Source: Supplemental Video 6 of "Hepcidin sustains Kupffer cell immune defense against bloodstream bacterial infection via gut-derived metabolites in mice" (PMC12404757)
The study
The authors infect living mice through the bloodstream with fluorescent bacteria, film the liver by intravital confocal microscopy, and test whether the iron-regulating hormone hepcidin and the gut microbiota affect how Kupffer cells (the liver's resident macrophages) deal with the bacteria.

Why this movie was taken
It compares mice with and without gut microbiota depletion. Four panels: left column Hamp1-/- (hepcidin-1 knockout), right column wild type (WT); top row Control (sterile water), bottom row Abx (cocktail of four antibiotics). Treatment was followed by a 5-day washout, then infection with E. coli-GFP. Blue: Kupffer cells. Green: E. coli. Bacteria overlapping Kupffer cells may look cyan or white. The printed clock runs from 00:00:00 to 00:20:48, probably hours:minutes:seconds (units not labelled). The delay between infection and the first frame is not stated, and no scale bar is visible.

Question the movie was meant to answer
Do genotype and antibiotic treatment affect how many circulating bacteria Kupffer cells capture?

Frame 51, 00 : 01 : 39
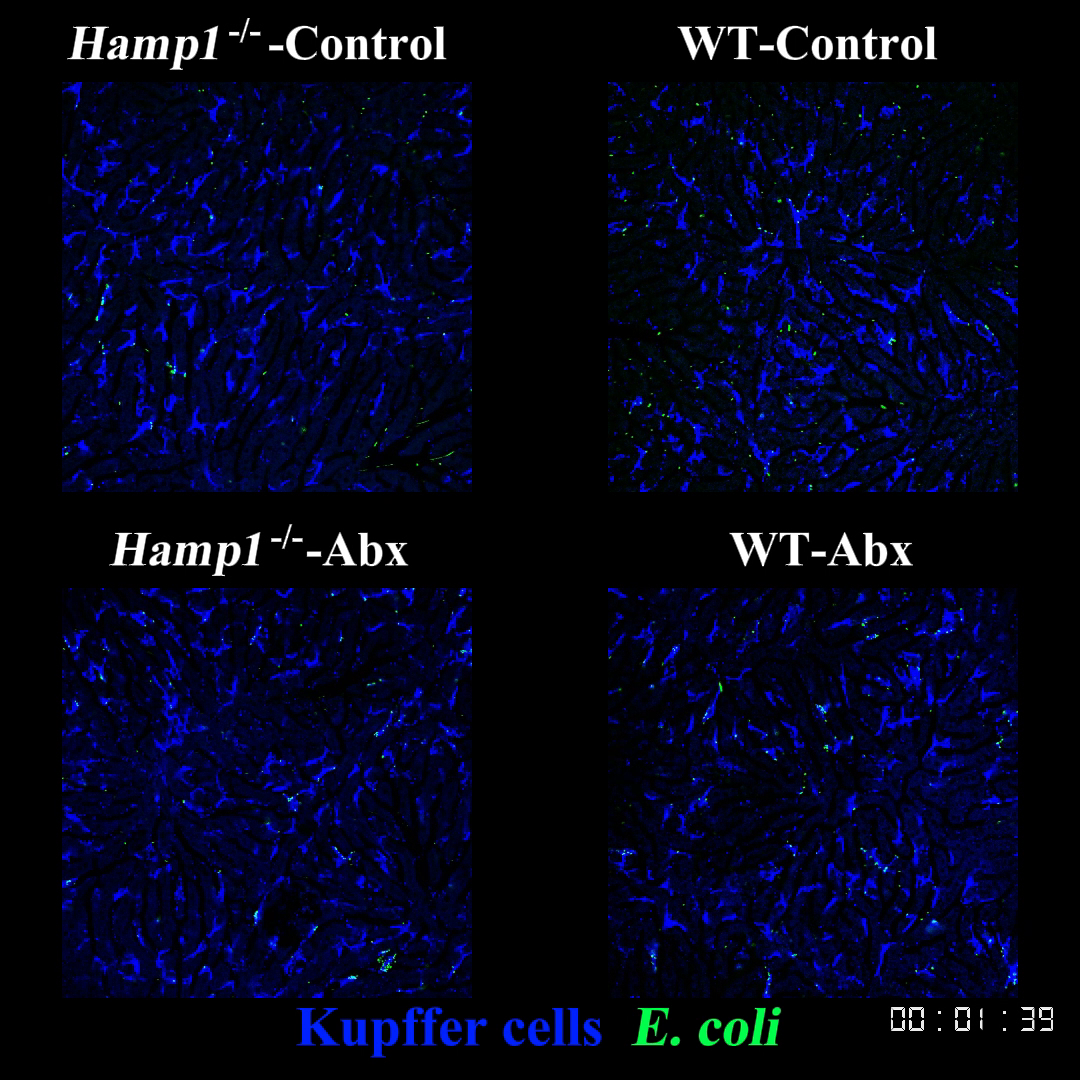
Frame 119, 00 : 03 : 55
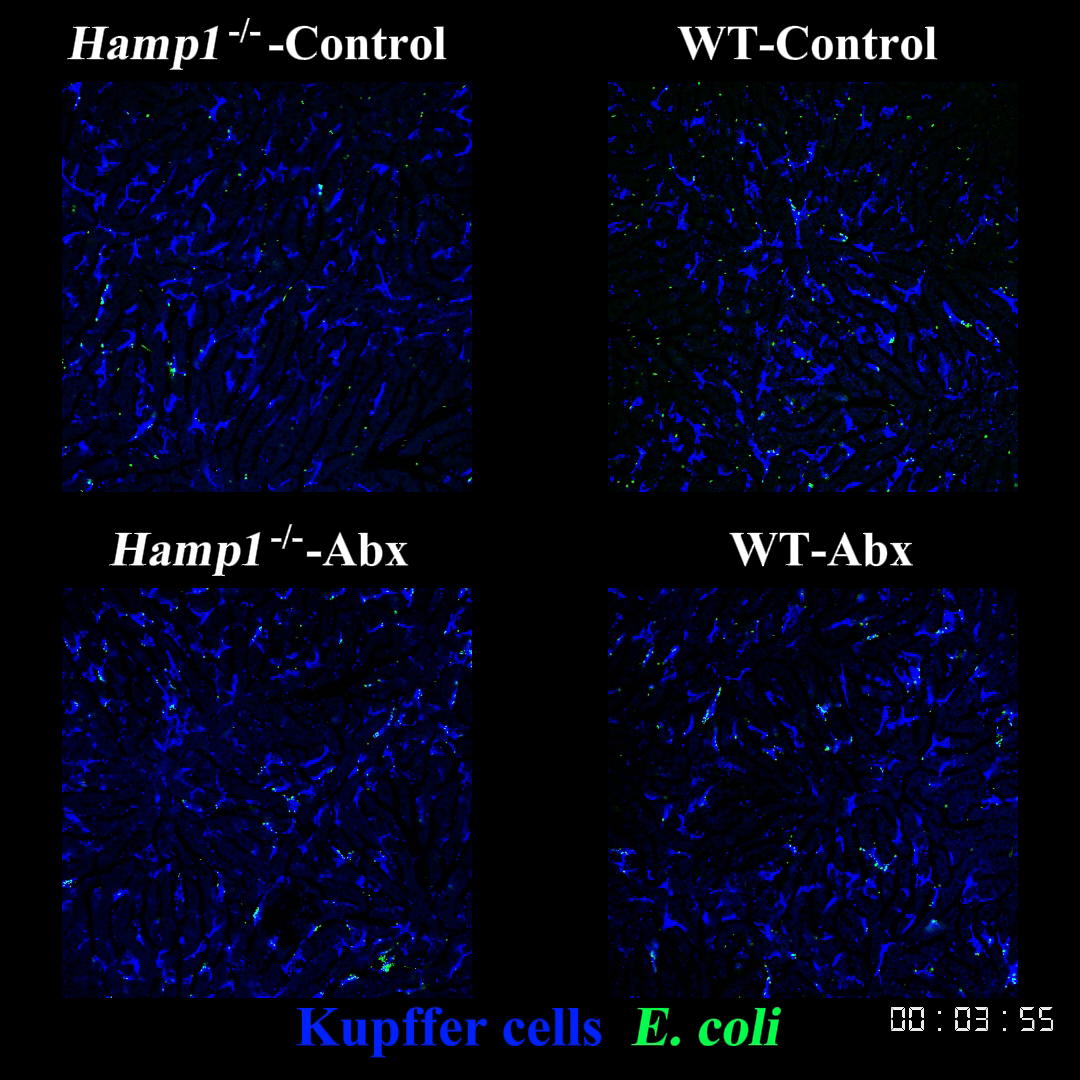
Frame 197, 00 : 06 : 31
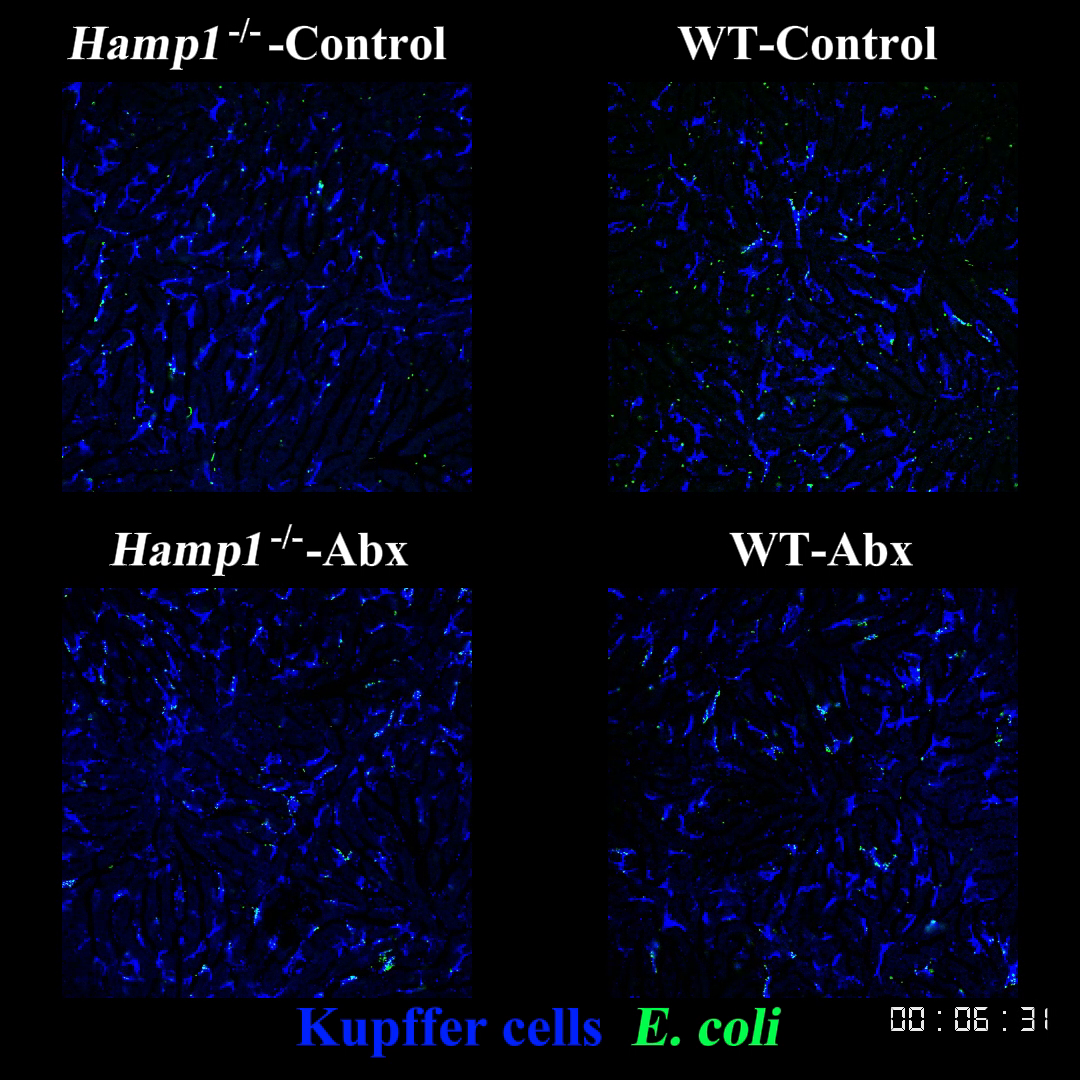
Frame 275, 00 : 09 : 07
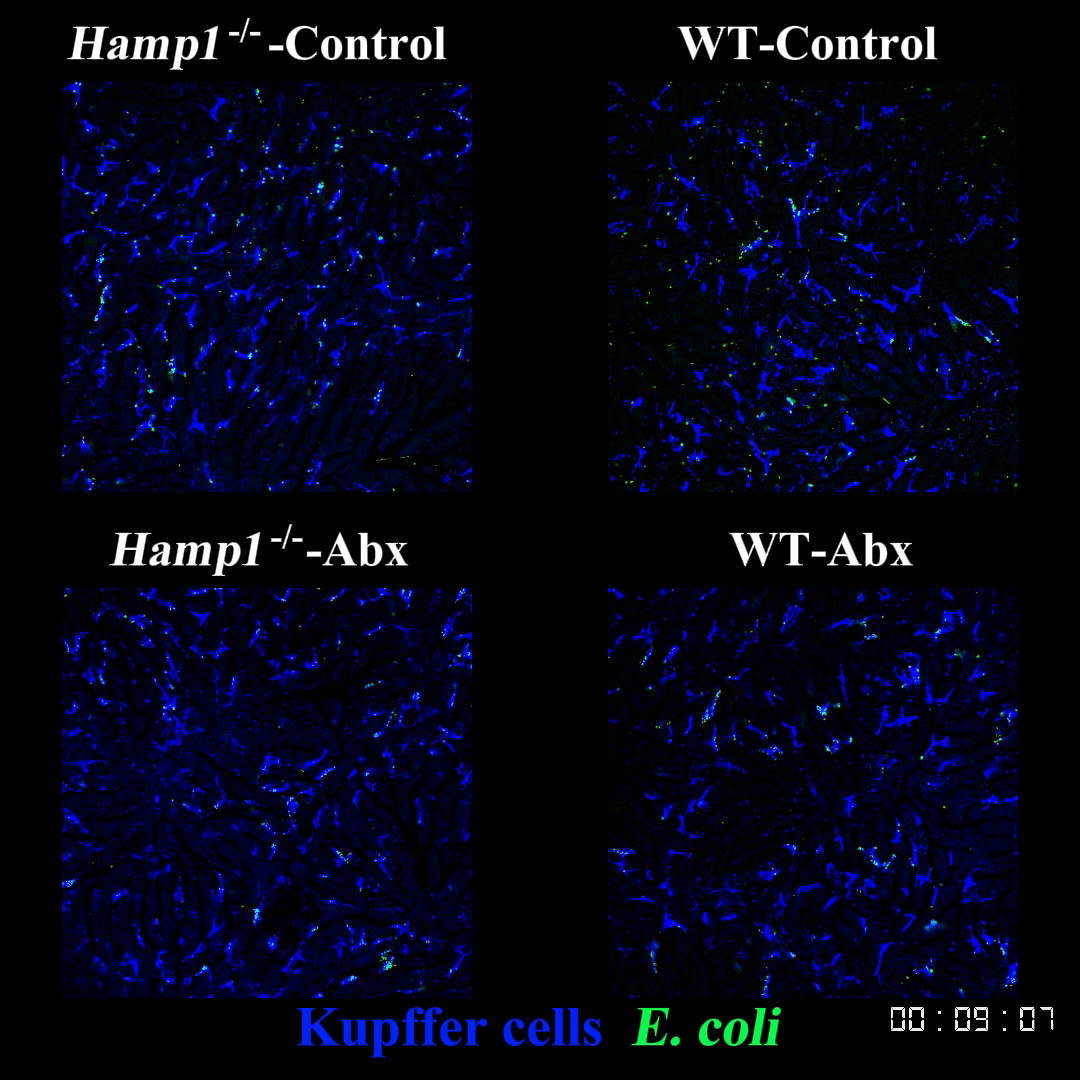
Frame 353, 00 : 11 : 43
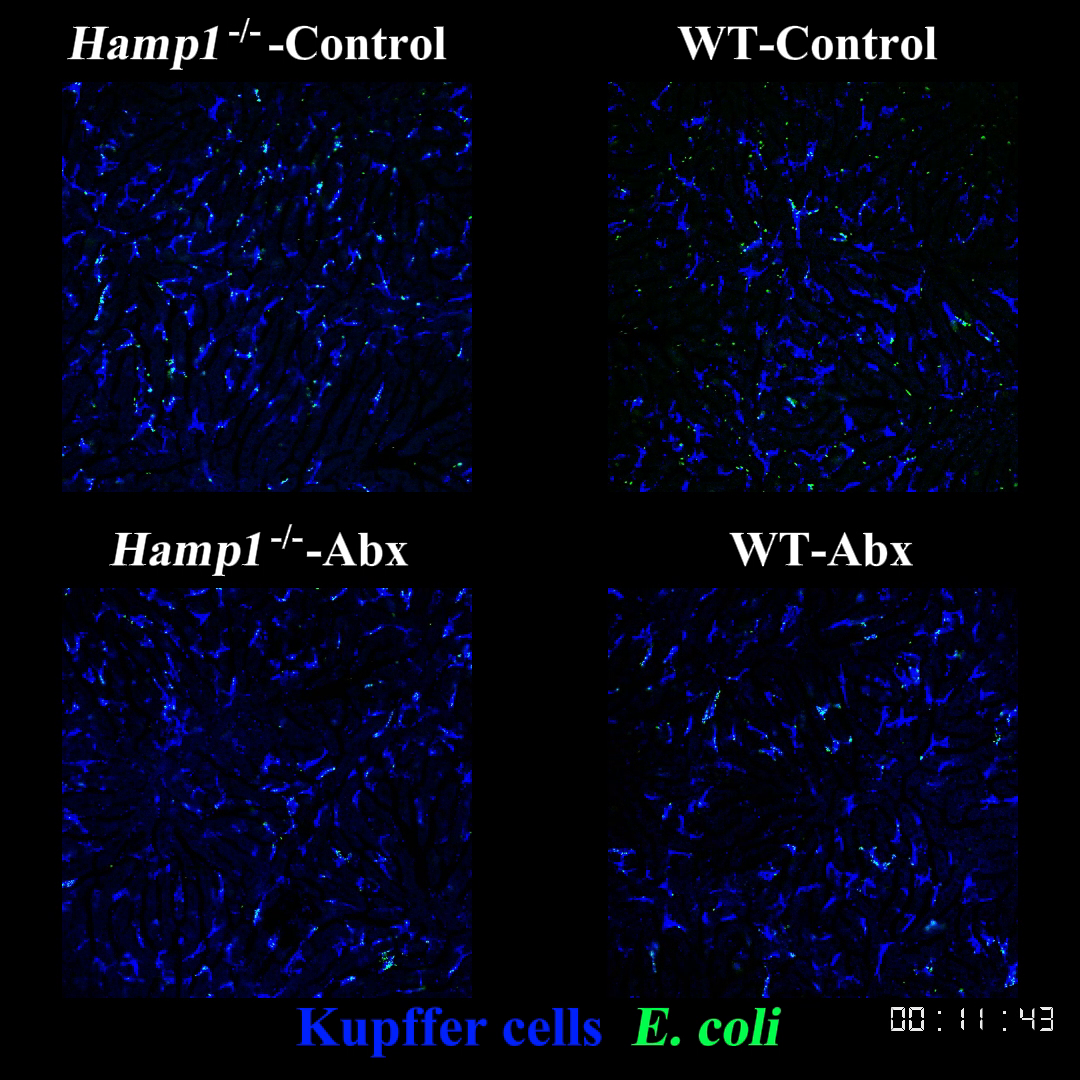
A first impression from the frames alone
Delayed, field-wide capture surge in hepcidin-deficient Kupffer cells without a visible rise in circulating bacteria. Frames: these Kupffer cells gain little for about five minutes. Bacteria-bearing cells then go from under a fifth at 03:55 to about 60% by 09:07, steepest around 06:45 to 08:30. Cell outlines stay the same, free bacteria do not visibly rise, and almost all newly bound bacteria stay. Established: capture depends on delivery, shear and opsonin or receptor engagement, and a fixed trap with falling supply should slow down rather than speed up. Inference: something changed the arrest probability. Candidates are complement coating passing a threshold, slower sinusoidal flow, opening of sinusoids, or Kupffer activation by first contacts. Bacteria moving too fast to be imaged could also hide a delivery pulse.

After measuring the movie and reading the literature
Liver macrophages start holding bacteria after a delay
In one film panel from a hepcidin-deficient mouse, the liver's macrophages held few new bacteria for about four minutes and then, although fewer bacteria were visible in the blood, caught and kept them about ten times more often per visible bacterium; only one of 17 other panels clearly did something similar.

What cannot be tested comes first: these films give no flow speed, no measure of complement or antibody on the bacteria, and no time of injection. The cause is therefore inference.

What is seen is firm for this one field. A fixed trap should slow as the blood empties, as WT-Abx does. In Hamp1-/--Control, bacteria held on Kupffer cells number about 45 at minutes 1-3, then rise about five-fold to 241 by minute 11 and level off. Between minutes 3 and 9 visible moving bacteria fall from 41 to 14 per image. Arrests lasting two minutes number 22 in minutes 1-4 and 113 in minutes 6-9, a ten-fold rise per visible moving bacterium. Detected stops rise about six-fold, and the share that hold from 22/46 to 113/136. Arrivals are step-like, older bound bacteria do not brighten together, and onsets are field-wide within 0.7 minutes by quadrant.

Some measurements are less tidy. The Kupffer image sharpened somewhat during minutes 4-8; stationary spots off Kupffer cells rose briefly from 19 to 34; lasting arrests off Kupffer cells rose about 1.6-fold per visible bacterium. The ratio also climbs in the Abx panels as moving bacteria run out, though their absolute capture falls. These leave room for a flow change but are small beside the effect on Kupffer cells.

It is not a property of hepcidin deficiency. A clear delayed rise appears in 2 of 18 panels: here, and more slowly in Supplemental Video 7 in a knockout given wild-type microbiota. Among comparable Hamp1-/- panels it is 1 of 5; S2, S8 and S9 do not show it and S10 only hints at it. WT-Control in this film holds few of its stops and its moving bacteria persist.

The best explanation, at about 45%, is a rise in the chance of adhesion as plasma factors coat the bacteria. The nearest study opened found C3 necessary to hold yeast but not to stop it; here stops rise more than holding, which counts against a simple match. A review ties Gram-negative capture to C3. Changed perfusion is the main rival at about 28%; unseen fast bacteria and Kupffer activation remain.

Figure 3 and the supplementary legends give averages, with no lag found. This film's two controls run opposite to Figure 3B, so one field is not the group. Next: several mice with recorded injection time, plasma dye, inert beads, and C3-deficient animals.

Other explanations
(a) Sinusoidal flow or perfusion of the exposed lobe changed, raising contact time or delivery: about 28%. For: one field; lasting off-KC arrests per visible bacterium also rose about 1.6-fold, and off-KC stationary objects rose briefly to 34. Against: that is small beside the 10-fold on KCs; off-KC moving bacteria still in place 12 s later did not increase (0.13-0.18 before, 0.09, 0.15, 0.05 at 6-9 min); streak length unchanged to 6 min. Speed is not resolved.
(b) Hidden delivery pulse of bacteria too fast to see, or uneven mixing: about 12%. Against: visible moving bacteria only decline. Flux = density x speed, and speed is unknown.
(c) KC activation or platelet help after first contacts: about 10%; KC-specific, not separable from coating.
(d) Focus, brightness or playback artefact: about 5%. For: the coincident sharpness rise. Against: step onsets, no group brightening, stable KC image.
Panels may begin at different times after injection; both Abx panels are efficient from the start and may have changed before filming.

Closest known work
Nearest opened: PMC6783440 (passages read), Cryptococcus in mouse liver by intravital imaging. Same: sudden stops, releases and KC retention; C3 needed to hold but not to stop. Different: yeast, compared between genotypes; a constant increase in stopped yeast over 50 min rather than lag then surge. Left as new: a within-recording change in E. coli stopping and holding, in 2 of 18 panels.
PMC13722319 (opened; review): Gram-negative capture more C3-dependent; no timed switch in passages read.
PMC12404757 (source; opened): endpoint averages.
PMC12705745 and PMC9342791 (abstracts only): opsonin CRP, and capsule type, set KC capture; no timed switch in the abstracts.
PMC11668174 (natural antibodies): could not be opened.
Six searches of open titles/abstracts; absence there is weak evidence.

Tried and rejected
The one-frame test for moving bacteria failed because acquired images repeat in playback. De-duplicated versions broke down at 7-9 min in all four panels (persistence jumped to 0.6-0.9), so their transient values there are not used; 12-s sampling replaced them. A wave crossing the field: not seen at quadrant scale. A Hamp1-/--wide effect: came out against (1 of 5 comparable panels). Output of a check was cut after S9 WT-L. intestinalis began, so that panel, S8 and S10 rest on the less robust checks. Not run: flow speed, complement, injection time (no data).

